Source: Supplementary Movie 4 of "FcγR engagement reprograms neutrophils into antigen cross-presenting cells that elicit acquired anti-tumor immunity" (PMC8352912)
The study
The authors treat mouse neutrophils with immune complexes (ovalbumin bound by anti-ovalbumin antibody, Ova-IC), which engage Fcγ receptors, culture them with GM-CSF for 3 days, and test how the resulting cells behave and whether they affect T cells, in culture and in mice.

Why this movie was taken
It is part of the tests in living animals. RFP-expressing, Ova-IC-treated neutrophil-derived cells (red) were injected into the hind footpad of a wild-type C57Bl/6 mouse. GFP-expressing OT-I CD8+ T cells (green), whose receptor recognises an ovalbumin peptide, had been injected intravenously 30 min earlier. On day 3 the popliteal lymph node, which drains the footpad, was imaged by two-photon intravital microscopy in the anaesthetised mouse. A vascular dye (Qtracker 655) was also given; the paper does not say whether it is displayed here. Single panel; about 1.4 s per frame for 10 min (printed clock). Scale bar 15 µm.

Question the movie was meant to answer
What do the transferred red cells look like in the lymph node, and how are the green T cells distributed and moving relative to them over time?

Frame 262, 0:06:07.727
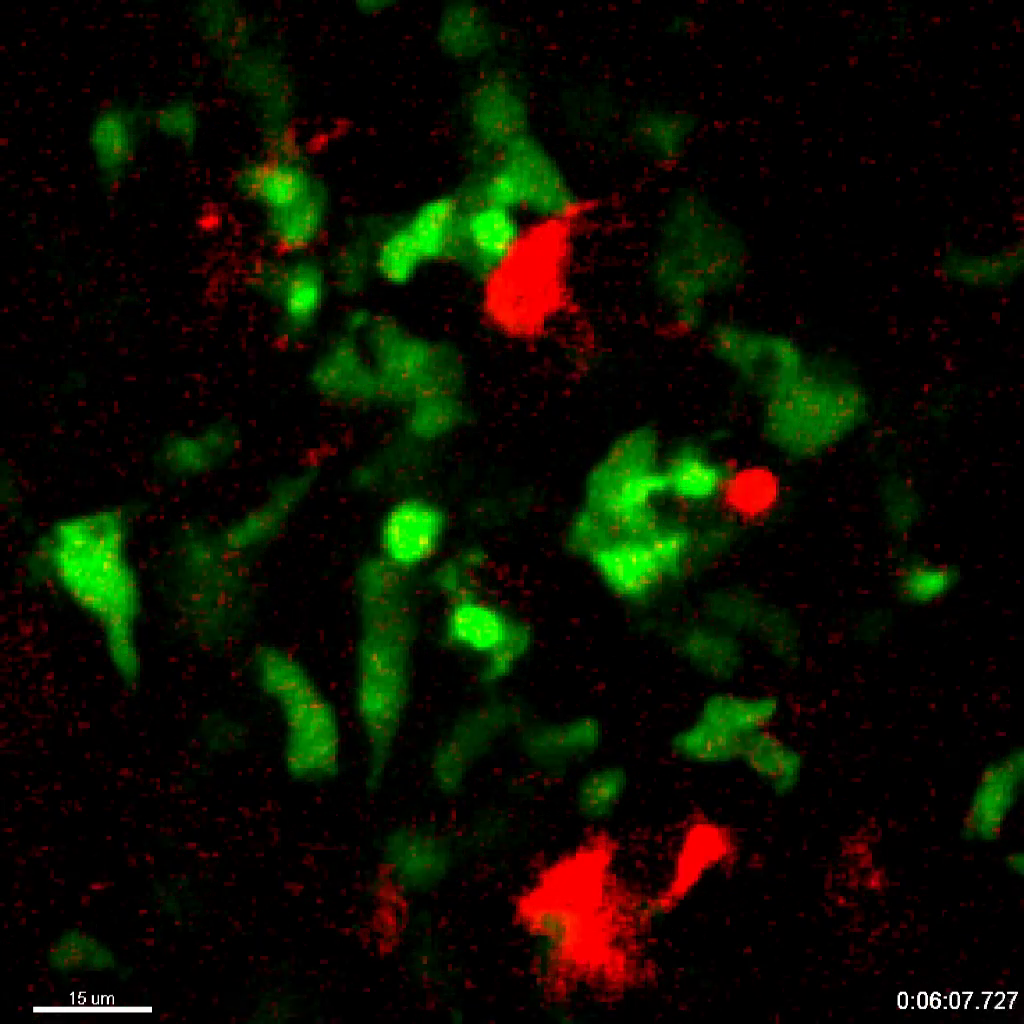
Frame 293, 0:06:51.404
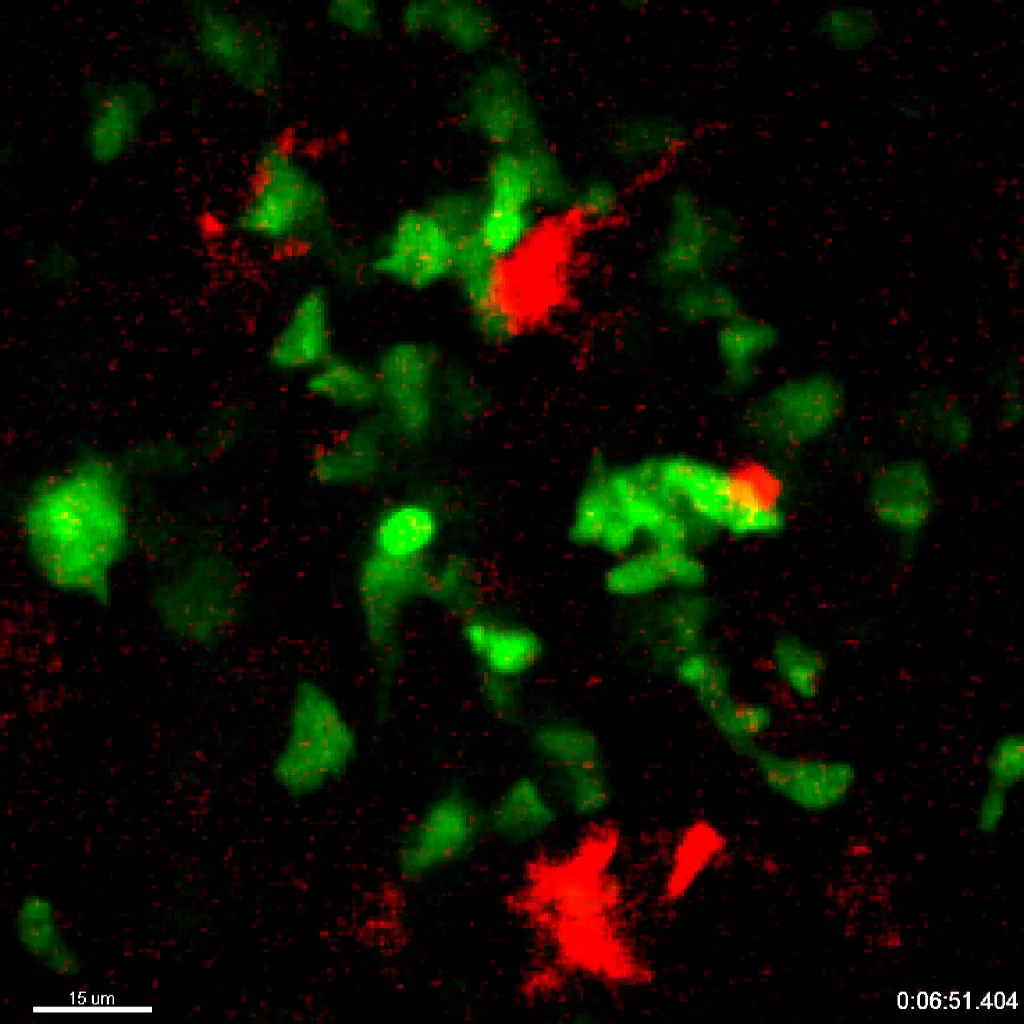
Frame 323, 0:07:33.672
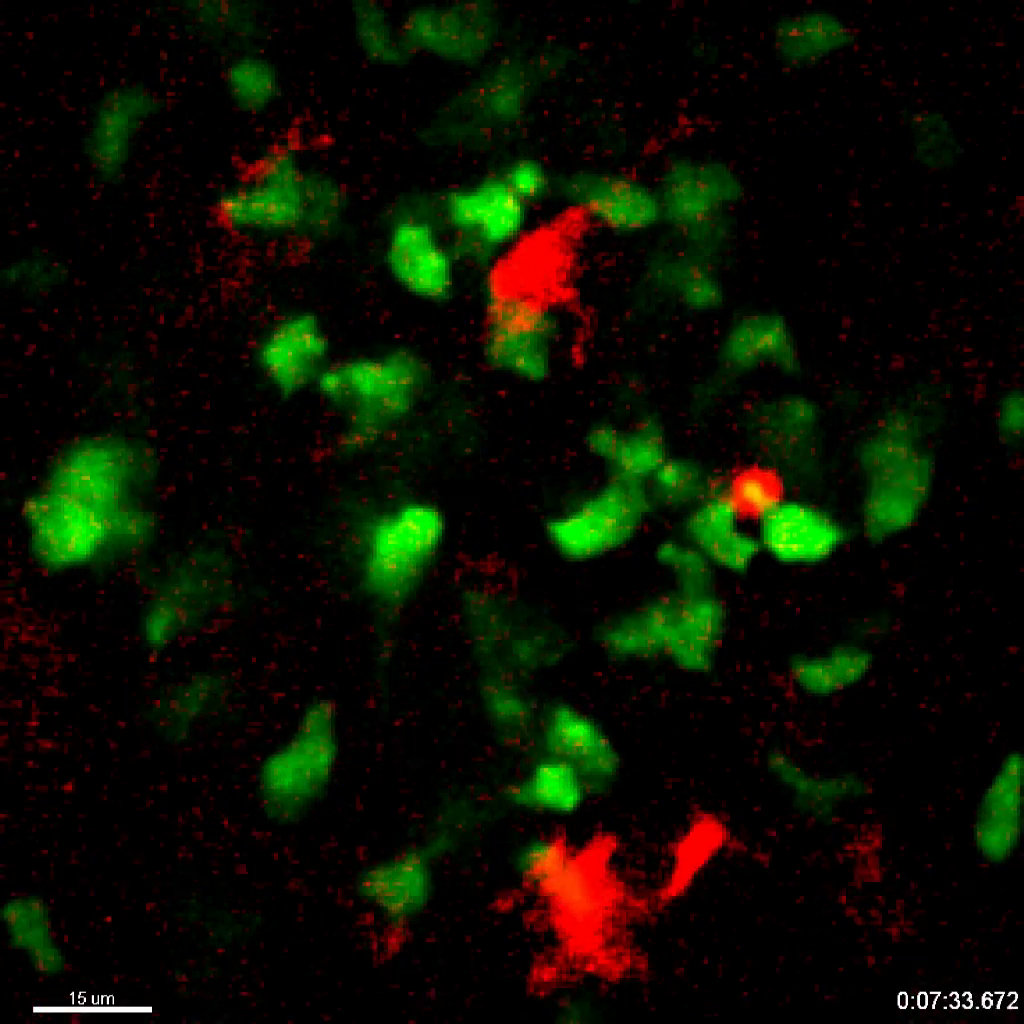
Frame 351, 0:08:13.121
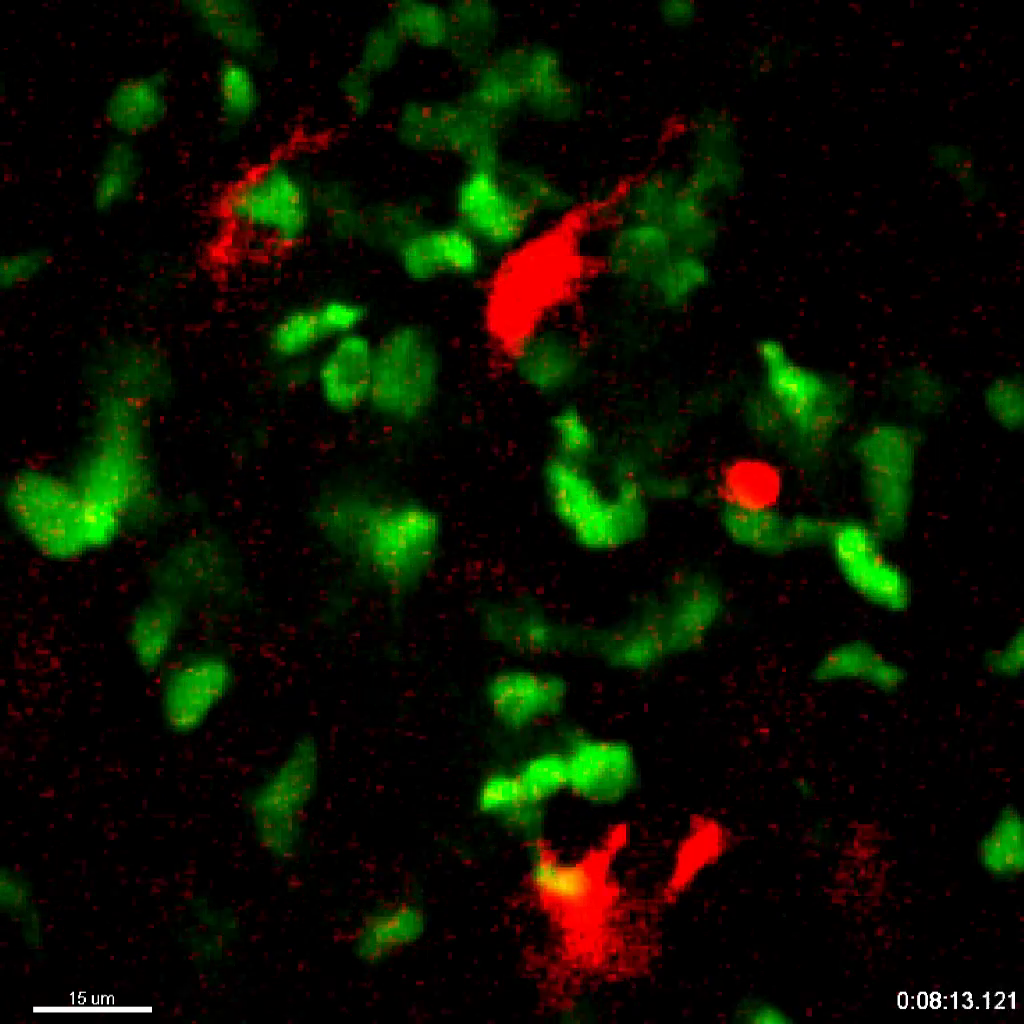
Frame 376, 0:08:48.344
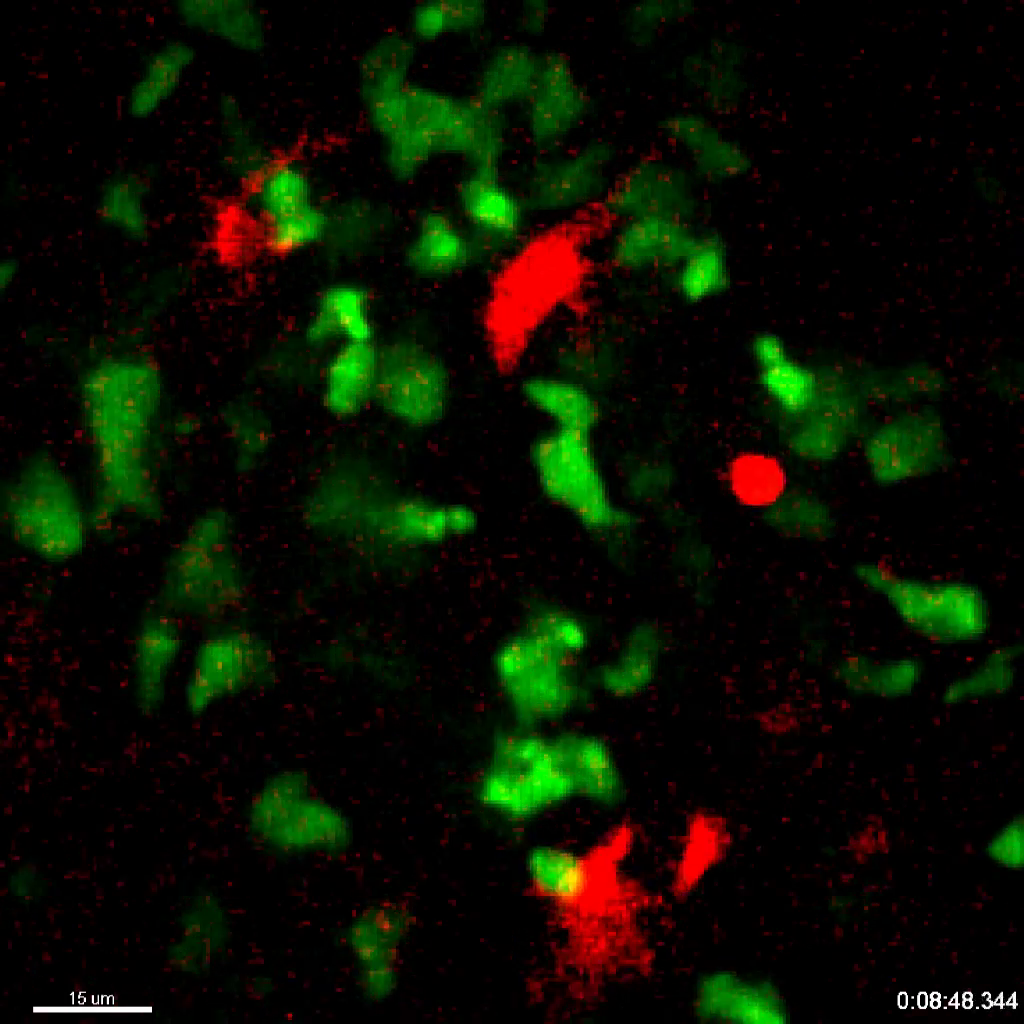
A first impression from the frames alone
T cells repeatedly curve around the same unlabelled spot. Seen: the T cells form a C around a dark pocket near 5:59-6:33, a U near 8:13-8:16 and an almost closed ring near 9:23-10:00. The hollows lie within about 5 µm of one another by eye, although the cells around them have reshaped and probably exchanged. Inference: a recurring hollow with changing occupants suggests a fixed unlabelled object, such as an endogenous dendritic cell, stromal cell or small vessel. It would explain why T cells gather here without an RFP+ partner, and it raises the possibility that resident cells take part in presentation. Random curvature of crawling cells remains possible.

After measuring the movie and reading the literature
T-cell hollows do not share one spot
In a mouse lymph node, green T cells form C-, U- and ring-shaped outlines, but the C lies 9 to 11 µm from the other two, and the U and ring are two bends of mostly one cell around nearly the same point, so the movie does not show a fixed host object that successive T cells gather around.

What cannot be settled comes first: host cells are unlabelled, there is no z-stack, and the vascular dye is not separately shown. Whether anything fills these hollows is untested.

The first reader saw T cells form a C, a U and a near-ring around what seemed one dark spot. All three outlines are there. Only one of three pairs shares a place: U and ring agree to 1.5 µm, but the C is 9.3 and 10.7 µm away.

The proposed exchange of cells around that place also fails for U and ring. One cell, separated from its neighbours, was followed from frame 352 to 427 and made 73-100% of the wall in 13 of 13 sampled frames. It cups, straightens, then curls again. A brightness dip at 342-348 suggests that part of the U is the cell leaving the imaged plane (inference).

T cells occupied the sites at other times. The U and ring points were green throughout 256-295, and the C point throughout 280-295. This is weaker than it sounds, because green also overlies the solid round red body in most frames of two periods.

Several measurements favour an object. The cell's centre moves about 5 µm while the hollow stays within 1.5 µm. The later spot has no permanently dark pixel at a threshold of 60, but has 9 of 193 at 90 and 55 of 193 at 120; 11-36% of sampled pixels in the T-cell zone are equally dark. The C place opens again near 311-331 after filling.

Against chance the result is mixed. Over nine shuffle settings, two-time recurrence was unremarkable (p=0.08-0.37), three-time recurrence was borderline (0.03-0.13), and the U/ring site's strength ranged from 0.035 to 0.43. An implanted three-bout hollow was detected (p=0.005). The strongest site in the field is a different one, beside the branched red cell.

I therefore prefer bending and crowding (70%), leave 25% for a small local obstacle met by one cell, and find little for a presenting host cell that organises the group (3%). Members of the group also touch the visible round red body.

The paper reports contacts with red cells, counts and dwell times, not hollows. Its cross-dressing test was negative, in spleen. Inferring an unseen dendritic cell from T-cell clusters has precedent, as has antigen transfer to resident dendritic cells. Movie 5 is too sparse to test recurrence. What remains is one cell bending twice at one point, cause unknown.

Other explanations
1. A small fixed local obstacle (stromal strand, unlabelled leucocyte or process) around which one cell bends in about frames 327-427 (about 25%). For: 1.5 µm agreement and the persisting dark core. Against: one cell only, 1 of 1 followed; dark cores are common, 11-36% of sampled zone pixels. Earlier filling does not exclude an object: GFP also overlies the solid round RFP body in 84% of frames 151-200 and 78% of 296-344.
2. A fixed endogenous dendritic cell presenting antigen and organising the whole group (about 3%). For: T cells gather in a gap without visible red. Against: 1 of 3 pairs of hollows coincides; no exchange between U and ring; group members also touch the visible round red body; the paper's spleen cross-dressing test was negative.
3. Small vessel (about 1%): a lumen several µm wide should stay GFP-free; the persistent core is only 9-55 of 193 px at GFP 90-120. Display of the vascular dye is not stated.
4. Drift or duplicated frames alone (about 1%): not found.

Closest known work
Nearest opened: PMC6743022: P14 T-cell clusters in lymph nodes imaged without visible DCs, taken as suggesting a common DC platform, while the authors say they lack direct evidence. Same: inferring an unseen APC from T-cell clustering. Differs: viral infection, no recurrent hollow in the passages read. 
PMC3069042 (opened): injected DCs pass antigen to resident langerin+ CD8α+ DCs that prime CD8+ T cells. Same: host cells presenting transferred-cell antigen. Differs: BM-DCs i.v., shown by depletion and allogeneic cells, not by hollows in movies. 
PMC4755752 (opened): T cells crawl in a confined FRC meshwork; background for bending round unlabelled structures. 
PMC2700268 (opened by keyword, no matching passage): T cells and DCs during Toxoplasma infection. 
PMC7616026 and PMC4450069: search openings only. 
Left as new: only that one cell bends twice at one point, cause unknown.

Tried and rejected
Occupancy as a refutation: first run at GFP 60 only, it found no permanently dark pixel; at 90 and 120 a small core remains, so it is withdrawn as decisive. Occupancy on the round RFP body showed that GFP can overlie a solid object. Simple overlap tracking merged two cells and was replaced by watershed tracking. Shuffles: 12 runs with 30-frame blocks put the two-bout area above all 12 (148 against 49-125 µm2); 40 runs with 40-frame blocks gave p=0.20 (two bouts), 0.05 (three), 0.025 (field maximum); 9 settings of 200 runs gave the ranges stated. Results vary with block length and shift size. Movie 5: too sparse. Literature searches found no closer case.

